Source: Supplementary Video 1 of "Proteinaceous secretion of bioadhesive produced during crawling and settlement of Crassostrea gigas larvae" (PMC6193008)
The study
The authors examine how pediveliger larvae of the oyster Crassostrea gigas (the late larval stage, which has a foot) attach to a substrate. They describe the foot and the attachment material using histology, electron microscopy, spectroscopy, proteomics and in situ hybridization.

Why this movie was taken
It is the live light-microscopy part of the description of settlement. Larvae were hatchery-reared at 25 °C and sampled at about 14 days after fertilization; shell length at this stage is about 280 to 300 µm. No stain, marker or genetic treatment is mentioned for the movie; contrast appears to be plain transmitted light. The movie opens with a title card, and at least one later part carries an overlaid caption with a playback speed (x8 in the last frame), so time may not run at one rate throughout. The last frame is a single view of one larva beside a translucent fragment; the paper does not say what the fragment is (the settlement tanks contained micro-ground shell). Frame interval and scale are not stated.

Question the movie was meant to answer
What do the larva's foot, shell and internal tissues do around settlement, and does anything change where the larva meets the substrate?

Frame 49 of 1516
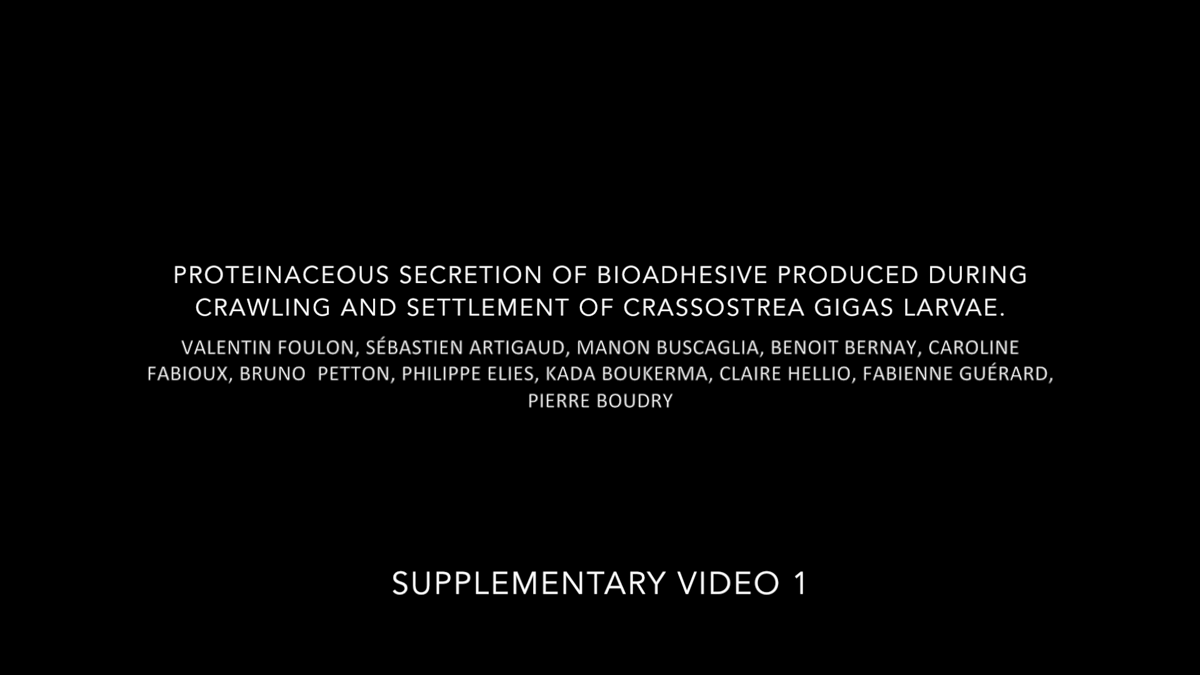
The Pacific oyster pediveliger is a larva at the end of its swimming life, about to choose the surface it will stay on for good. From other work, its two valves enclose a ciliated velum for swimming and feeding, a digestive gland, adductor muscles, gill rudiments, a pair of eyespots and a muscular, ciliated foot. Muscle and fluid pressure push the foot out between the valves, and retractor muscles pull it back. Its cilia and sensory cells test the surface, while its gland cells secrete material that gives temporary grip during crawling. At settlement, oyster larvae release a cement that fixes the left valve to the substrate; metamorphosis then removes both velum and foot. Temporary grip has to be reversible and permanent attachment does not, so the two probably call for different secretions.

The movie should show how foot, valves and soft tissues behave around this switch, and whether material appears at the contact with the substrate. Without a stain, a thin transparent adhesive could be present and go unseen. No larva is in view yet: the title card names a proteinaceous bioadhesive made during crawling and settlement, which is the authors' conclusion, so the animal's starting state remains unknown.

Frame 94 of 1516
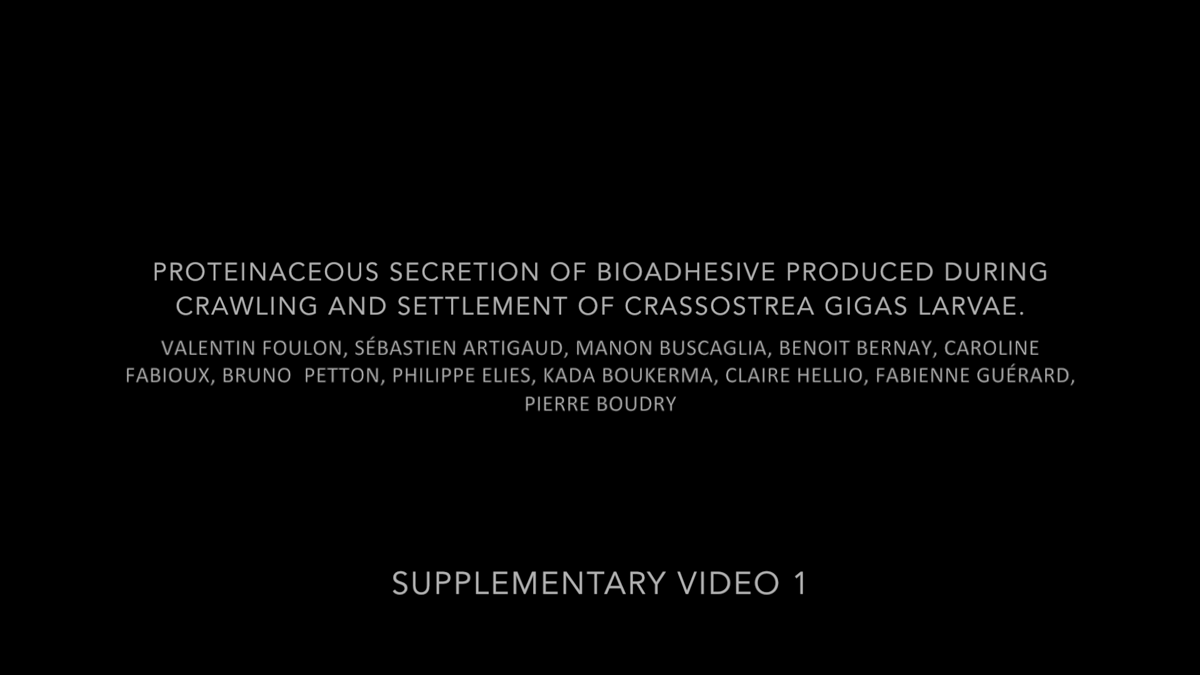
No larva has appeared yet: the title card is only fading out, so this interval says nothing about the state of the foot, valves or velum, and the animal's behaviour can be timed only from its first appearance.

The title does pair crawling with settlement, two behaviours that make different demands on the foot. A crawling pediveliger has to grip, pull its shell forward and let go again, so its foot should extend and shorten repeatedly while the shell changes position. A larva that has cemented should keep its shell fixed to the substrate even when the foot moves or withdraws. Shell movement relative to the substrate will therefore be a better test of attachment than foot activity alone, although a resting larva could also lie still without being glued.

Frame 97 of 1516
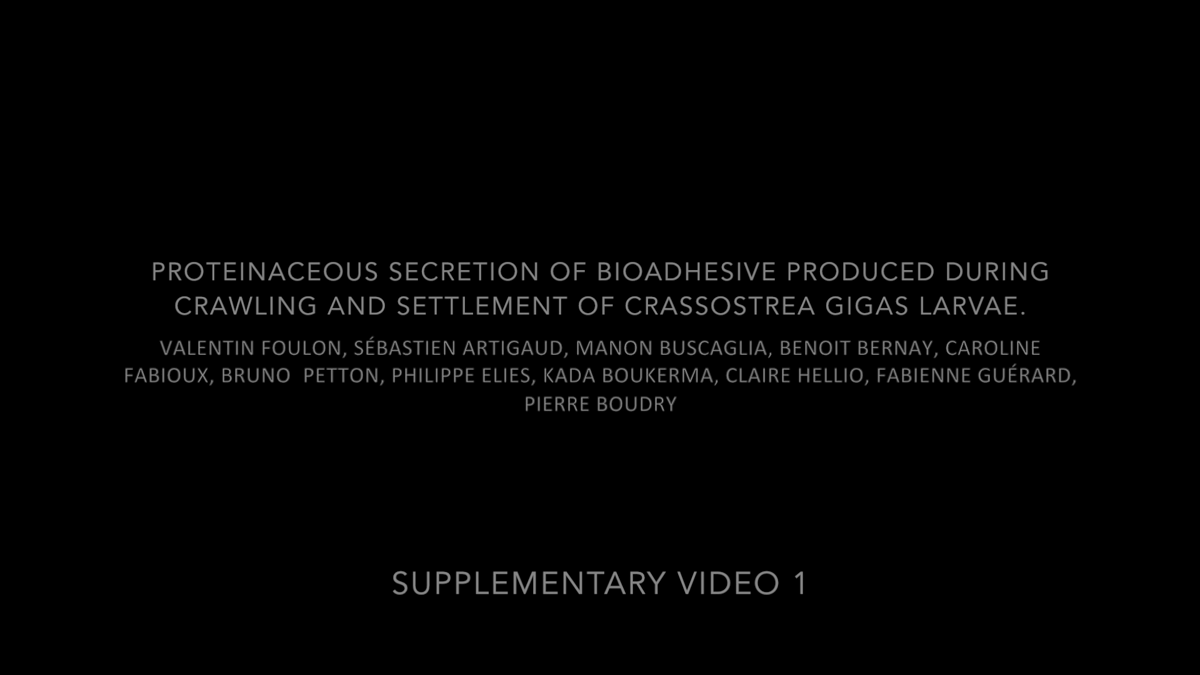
The larva is still out of view; only the title card fades further over these three frames, so the movie has yet to show the state of the foot, shell or contact surface, and nothing in the earlier notes is strengthened or weakened.

The title's word "proteinaceous" is worth holding on to as a limit on what the coming footage can show. Secretory cells that make a protein adhesive usually store it in granules and release it by exocytosis, and in other marine attachers the released proteins then spread and set under water. In unstained transmitted light, the larva could reveal this only indirectly, through a visible thread, film or trapped particles, or through the shell resisting movement. That the material is protein has to come from the paper's spectroscopy and proteomics.

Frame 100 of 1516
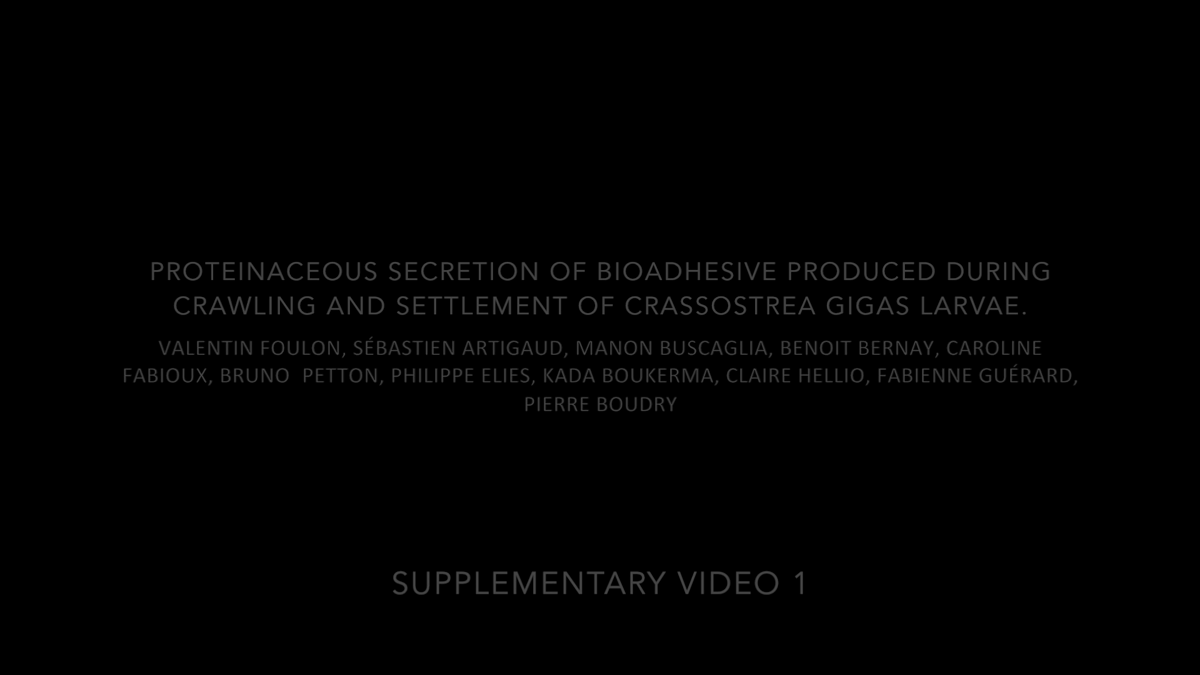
The larva is still not in view: the title card has almost faded to black, so the foot, valves and contact surface remain unobserved and no earlier reading changes.

One point will matter when the animal appears. In oysters generally, a pediveliger that is crawling has not yet committed itself: it can pull in its foot, spread the velum and swim off to test another surface, and only cementation ends that choice. An extended foot will therefore show that the larva is exploring, not that it has settled. Its movements also run on different clocks, with cilia beating many times a second and foot muscles probably working over seconds. Because at least one later part is sped up, foot strokes there may look brisker than they were, and ciliary beating may blur or appear at a false rate.

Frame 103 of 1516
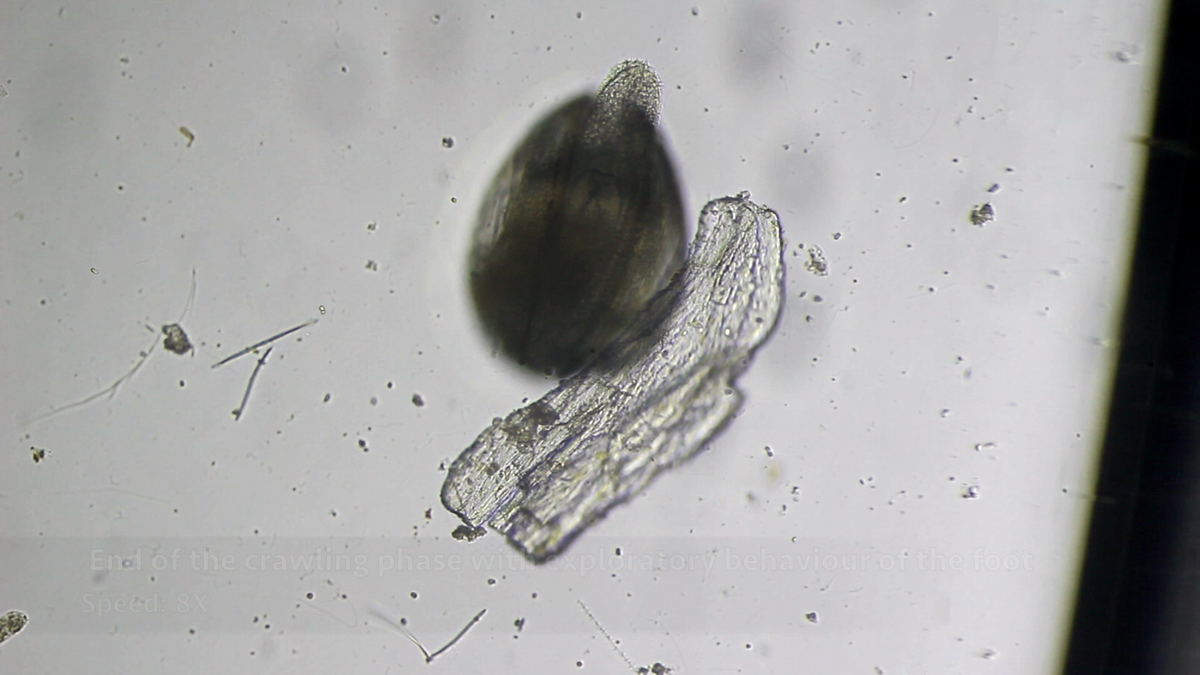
The pediveliger comes into view with its foot already out and no velum visible outside the shell, the posture of an animal working a surface rather than swimming. A short, blunt, translucent foot projects beyond the valve margin, while the shell and the tissues packed inside block most of the light, hiding the gut, eyespots and gill rudiments. The foot's grainy texture could come from its ciliated surface, gland-cell contents or both; this view cannot separate them.

The flank of the shell lies against or overlaps the translucent fragment, while the foot points away from it. Contact here does not show attachment, and no thread or film is evident. The caption calls this the end of crawling, with exploratory foot behaviour, which is the authors' reading; one view cannot show movement. The caption also gives 8x speed, so acceleration applies from this first sequence, not only to a later part.

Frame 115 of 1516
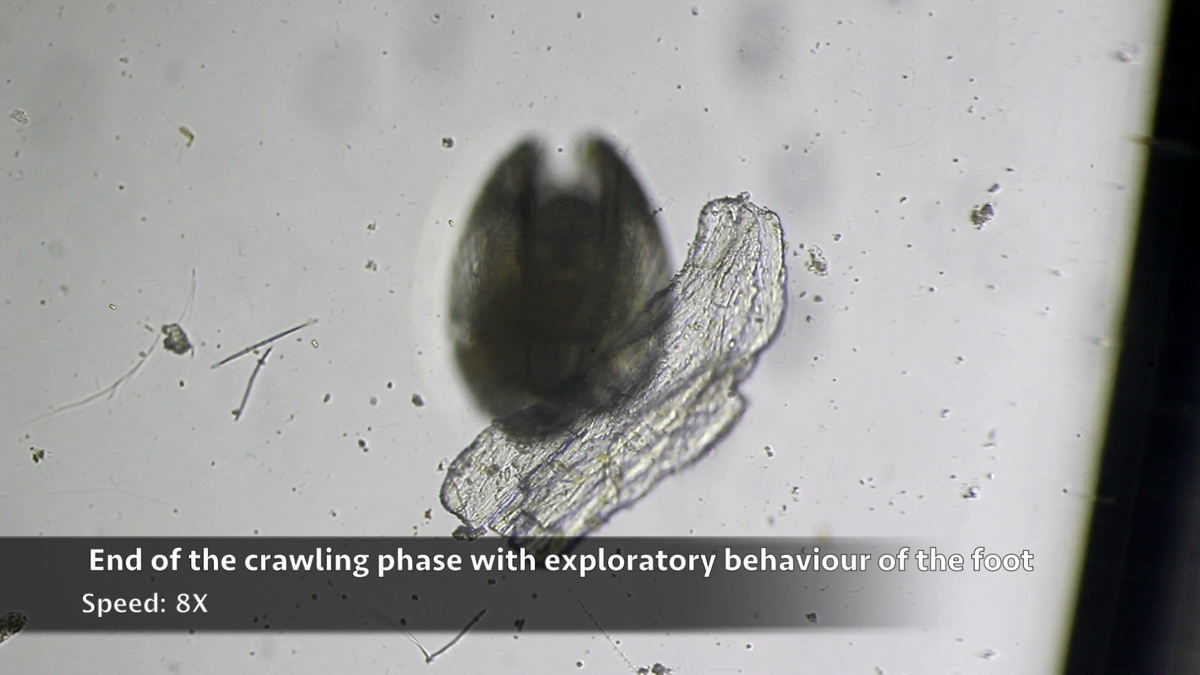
The larva is actively working its foot and its shell is still free to move, so it has not been cemented. The foot first lengthens into a tapered finger as the shell slides back over the fragment; the shell then moves forward while the foot tip stays in nearly the same place. That fits a tip gripping the surface briefly while pedal muscles pull the shell toward it, though neither the grip nor any secretion is visible, and 8x playback may hide steps between frames.

The foot then disappears between the valves, probably drawn in by its retractor muscles, and the shell drops back farther over the fragment. The valves stay parted, leaving a clear gap between their tips, so this is not a protective shutting of the shell: the adductors have probably stayed partly relaxed, leaving the way open for another probe. The fragment barely moves throughout, so overlapping the shell does not mean the two are bonded.

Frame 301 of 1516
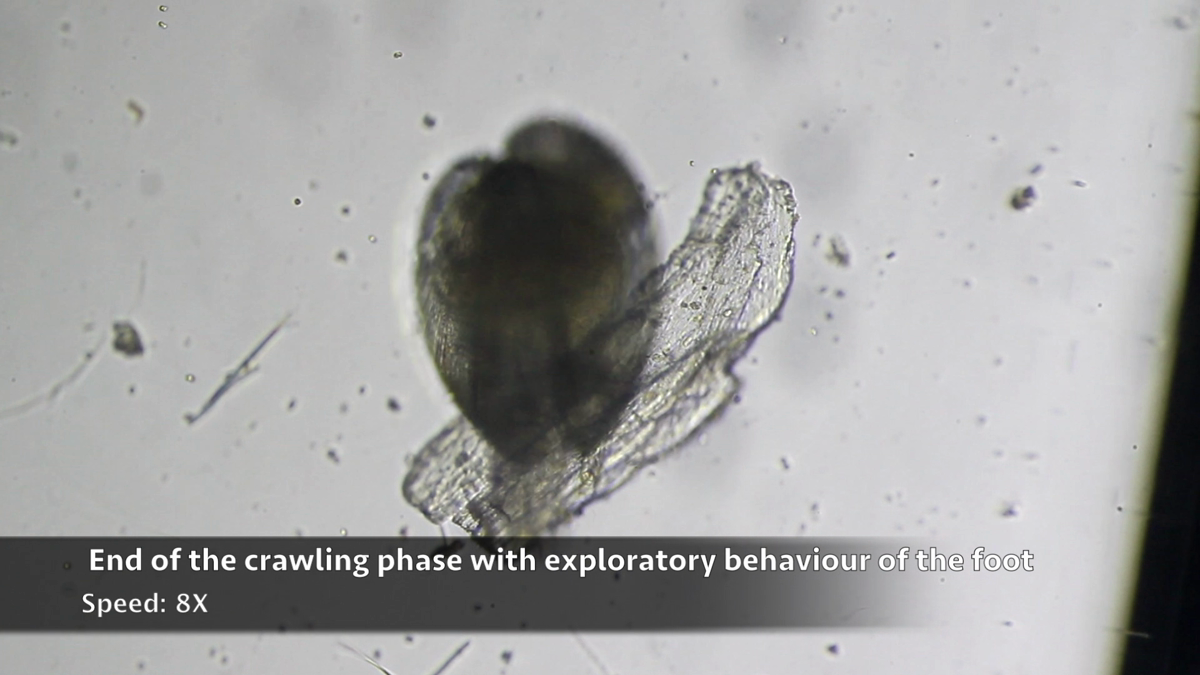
The larva crawls by repeating the stroke it has just shown, and each stroke swivels its shell a little farther, so it turns almost on the spot through about half a turn and is still not cemented. The foot goes through about six reach-and-withdraw cycles, one roughly every 27 frames. In most of them it first comes out short and broad while the shell slides, then reaches out long and narrow, then disappears completely as the valves part. Pedal muscles pulling the shell against a brief foothold would explain both the slides and the swivel. Full withdrawal frees the foot to be placed in a new direction, so each cycle also samples a new patch of surface.

The gape ends facing across the fragment, with the hinge end opposite, and the foot lies over the fragment through the last dozen frames. As it does so, the whole fragment is drawn toward the shell by about 7% of the shell's length, while the surrounding debris stays put. That is the best sign so far that the foot grips what it touches, though drag from its cilia could help. The shift pulls the fragment's end away from a dark particle and uncovers a fine fibre, but a line already lay there at the start, so I do not read it as a new secretion. No deposit is visible.

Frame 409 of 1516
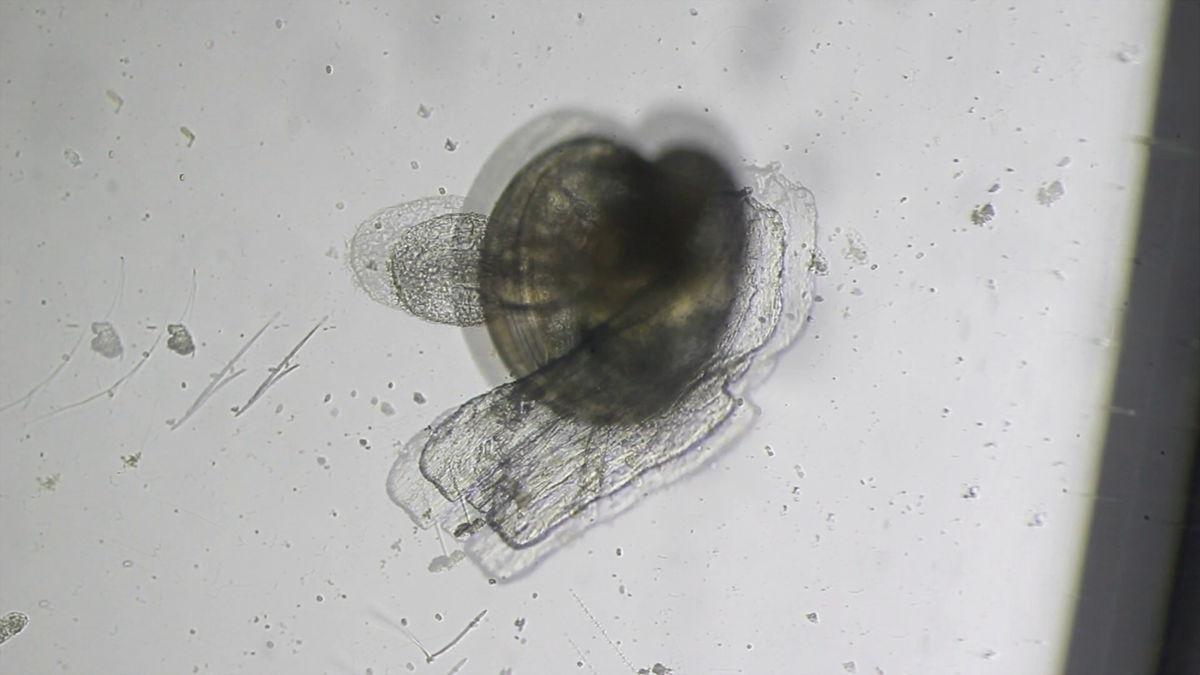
The larva is still exploring and has not cemented: it rolls its shell and sends the foot out in different directions. The shell first tips until both valves are seen nearly edge-on. It then stays almost in place while the foot reaches out at the end over the fragment, appears at the opposite end, and withdraws. The larva is probably standing on its gape, with the foot sweeping beneath the shell, so the surface can be tested all around without travelling.

The shell then rolls toward one side, presenting a valve more broadly, and the foot emerges short and wide, away from the fragment. Pedal muscles pulling against a brief foothold could produce this roll, but the grip itself is not visible. The fragment shifts by only about 4% of the shell's length, far less than the shell moves over it, and no deposit appears.

The latest doubled outlines are a dissolve between two shots, so they show neither a second foot nor sudden movement, and elapsed time across the cut is unknown.

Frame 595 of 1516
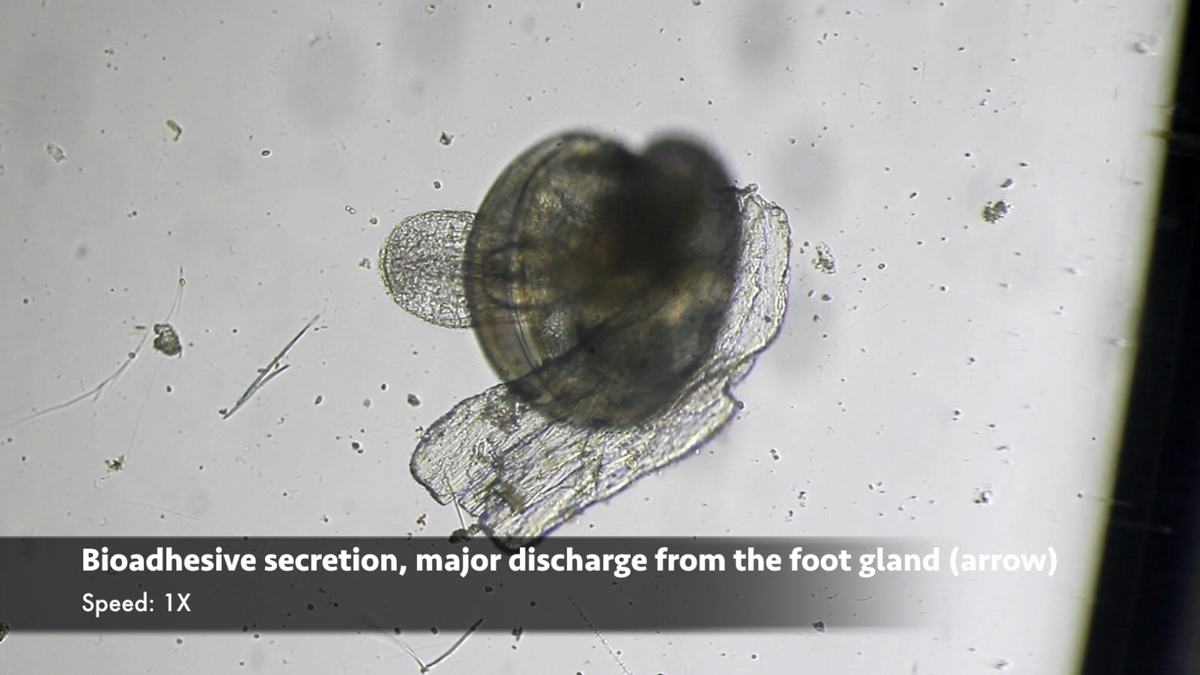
The larva has shifted from sweeping its foot around to keeping it out in one direction while foot and shell work against each other in a regular rhythm. At the captioned 1x speed, the cycle runs three times in this interval, about 60 frames apart. The broad, blunt tip creeps outward, the shell tips away from it and uncovers more of its base, and then the tip is drawn in as the shell rolls back. The length outside the valves changes by about a third each time, and the tip itself moves by roughly 5 to 8% of the shell's length, so it is not pinned to the floor. Alternate contraction and relaxation of pedal muscles would explain this, like a short version of the crawling stroke without full withdrawal. It would also work the foot's secretory surface against the substrate.

The caption announces a major discharge from the foot gland, but no arrow has appeared and I see no plume, thread or film at the foot. Gland cells may be preparing or already releasing clear material. The shell still rocks beside the fragment, so it is not yet cemented.

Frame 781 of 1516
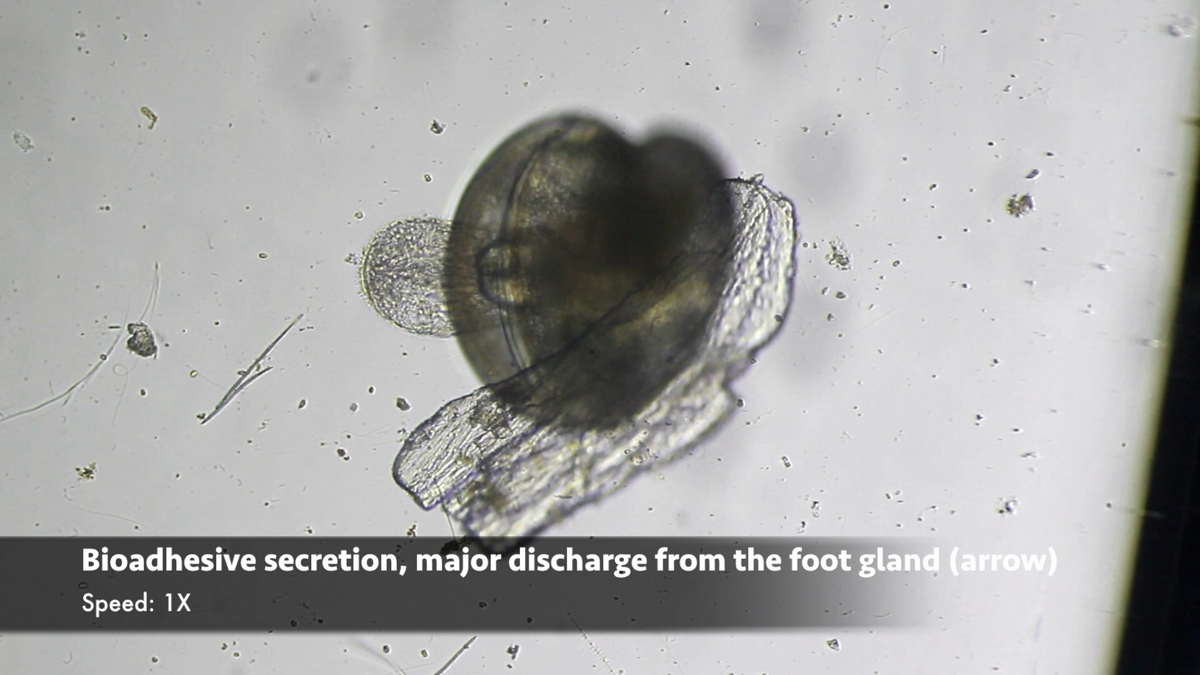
The larva keeps the same rhythm going for three more cycles, still about 60 frames apart, so this is a sustained behaviour rather than a new probe. The foot stays out, broad and blunt. Its tip works in and out near the same particles while the valve margin uncovers more of its base, slides back over it, and repeats the cycle in smaller strokes. At true speed these are unhurried muscular strokes, probably pedal retractors pulling foot and shell together and then relaxing. Such loading could press the sole down, or help squeeze out gland contents, but the gland itself cannot be identified.

Despite the caption, there is still no arrow, thread or plume around the foot. The grainy rim at its tip is probably cilia and surface texture, seen more sharply as focus shifts. As the shell tips away it uncovers a few small specks below the foot's base, which it covers again on the way back. The whole view enlarges slightly, so neither foot nor shell has grown. The fragment has crept only about 2 to 3% of the shell's length since this sequence began, while the shell still tilts, which again argues against cementation.

